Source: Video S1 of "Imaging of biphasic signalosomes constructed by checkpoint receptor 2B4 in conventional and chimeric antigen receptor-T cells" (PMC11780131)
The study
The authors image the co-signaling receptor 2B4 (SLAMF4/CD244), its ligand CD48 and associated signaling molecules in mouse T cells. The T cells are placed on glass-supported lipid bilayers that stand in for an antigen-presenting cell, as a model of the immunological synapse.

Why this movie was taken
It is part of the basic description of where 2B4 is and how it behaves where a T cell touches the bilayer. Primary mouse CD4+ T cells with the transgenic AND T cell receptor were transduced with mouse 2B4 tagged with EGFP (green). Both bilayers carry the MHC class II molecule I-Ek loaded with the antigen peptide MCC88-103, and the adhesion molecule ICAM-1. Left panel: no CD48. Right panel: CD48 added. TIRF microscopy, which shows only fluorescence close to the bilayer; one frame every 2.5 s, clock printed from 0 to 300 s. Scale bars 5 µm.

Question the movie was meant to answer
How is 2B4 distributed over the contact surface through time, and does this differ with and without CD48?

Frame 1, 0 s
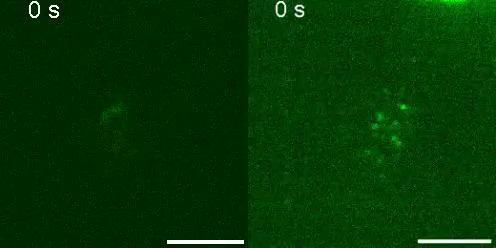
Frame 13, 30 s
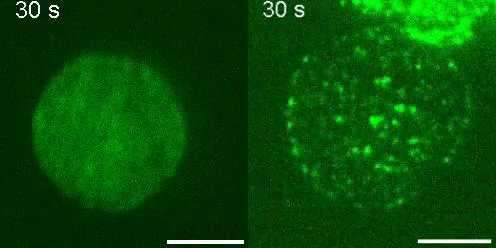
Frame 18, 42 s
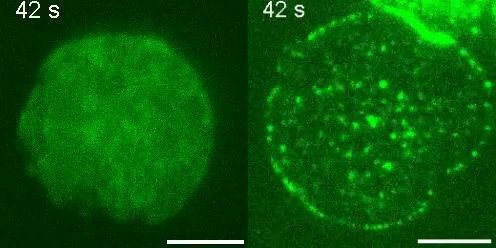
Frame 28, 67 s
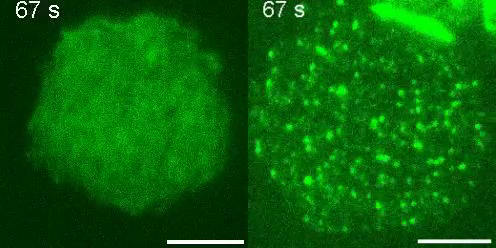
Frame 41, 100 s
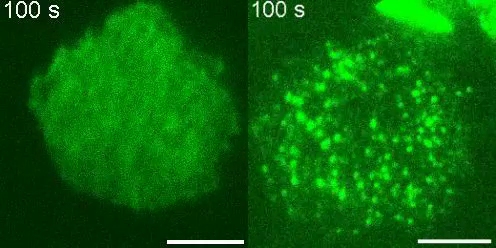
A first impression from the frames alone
2B4 is punctate from first touch with CD48 and nearly uniform for five minutes without it. Seen: with CD48, separate 2B4 puncta exist at 0 s and become dozens across the contact. Without CD48, 2B4 fills the contact almost evenly, even in lobes that extend and withdraw. Inference: MHC-peptide and ICAM-1 do not suffice for widespread clustering in this cell, and trapping by CD48 on the bilayer acts within seconds, probably before any slow signalling-dependent assembly. CD48 carried by the T cell itself evidently does not substitute. Only one main cell per condition is shown and the panel backgrounds differ.

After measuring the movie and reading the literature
2B4 clusters only where the bilayer carries CD48
In one cell landing on a surface that carries its partner CD48, the immune receptor 2B4 sits in bright dots from the first frame, while in one cell without CD48 it soon spreads almost evenly, which is the very result the paper's first figure reports.

The tests that would prove the mechanism cannot be run here: there is no labelled CD48, blocking antibody, binding-dead 2B4 or neutral membrane marker. What can be tested is whether the two cells differ, and they do.

When a T cell lands on a bilayer carrying CD48, its 2B4 appears as separate bright dots in the first frame, and dozens follow. With only antigen-MHC and ICAM-1, 2B4 soon spreads as a nearly even sheet. Only one main cell per condition can be measured. Local variation of 2B4 relative to its mean is higher with CD48 in 120 of 120 measurable frames, and the density of strong peaks in 118 of 120. At 30 s the variation is 0.41 against 0.08, and it stays five-fold different after the smooth cell is given the other's brightness and noise. It also survives matching for contact size. Dots persist with CD48: fine structure stays correlated after 5 s, but hardly at all without it.

Some results go the other way. A count set only by noise finds as many or more peaks in the cell without CD48, though these are shallow and short-lived. In frames 2 and 3 that cell has the denser peaks, because its first 15-25 s are patchy. Clock zero is not certainly first touch. Late on, the contrast narrows as dots crowd inwards.

The only other movie, one CAR T cell on its ligand, has dots from the start but no ligand-free panel.

The best explanation is capture of 2B4 by CD48 on the bilayer. The paper supplies the missing counts: by eye about 88% of 50 primary cells cluster 2B4 with CD48 and about 5% without, with similar results in two hybridomas, and about 72% with CD48 but no peptide. Those counts are at 2 minutes. 2B4 lacking its signalling tyrosines is punctate in two displayed cells. Capture before slower signalling is therefore reasonable, but inferred. CD2, which also binds mouse CD48, could contribute, as the authors say. That the T cell's own CD48 fails to substitute is untested; cis binding is known in NK cells.

None of this is new. It is the title of Figure 1 and of the movie, and recurs in Figures 2, 3, S1 and S3. PD-1 behaves the same way in the same assay. Only the variance and persistence numbers are added here, so I score it low.

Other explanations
1. Mouse CD2, which also binds CD48, makes the close contacts in which 2B4 collects. The authors raise it for antigen-independent clustering; not tested. As a contributor 0.35; as sole cause 0.08.
2. Membrane topography brightens microvillar contacts in TIRF. Against: size-matched early contacts still differ 0.168 vs 0.406, and no-CD48 structure loses its correlation within 5 s; confocal Fig 1C shows the same contrast. For: early patches without CD48, and peak density not higher with CD48 in frames 2-3. No membrane marker. Main cause 0.05; may add in the first 10-15 s.
3. Display gain, background or expression. Backgrounds (~40 vs ~62-72) and means (59 vs 32 at 30 s) differ, but the matched test leaves a 4.9-fold contrast at 30 s. 0.02.
4. TCR signalling assembles the clusters. Against: puncta in frame 1 and clustering without peptide. It may help placement (2B4/TCR PCC 0.219 vs 0.063). 0.05.
5. Pre-formed clusters anchored by CD48 rather than newly made. Not resolved at 2.5 s. 0.15, can overlap with direct binding.

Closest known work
PMC11780131 (source, opened): same cells, comparison and conclusion, with cell counts and a no-peptide control. Left as new here: only the variance and persistence numbers.
PMC8121797 (opened, passages), nearest other paper: PD-1-EGFP in T cells on I-Ek/ICAM-1 bilayers without or with PD-L1 or PD-L2, TIRF and kymograph; ligand-driven PD-1 microclusters. Same assay and kind of finding, different receptor.
PMC4892432 (opened, passages): in NK cells 2B4 binds CD48 in cis through the same site, which reduces trans binding. Bears on T-cell CD48; no bilayer clustering in the passages read.
PMC10244369 (abstract only): human PD-1 microclusters on ligand stimulation.

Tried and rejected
First masks and a global CV took in cell edges and the bright neighbour; replaced by eroded masks and local relative contrast. The CD48 mask stays approximate near the neighbour. A noise-only peak count was rejected as a clustering measure because it favours the brighter, less noisy no-CD48 panel, and is reported as contrary evidence. Tracking the two late spots without CD48 failed, since both tracks merged. Puncta survival depends on link step, so link-free correlation was added. The neighbour could not serve as a second CD48 cell.

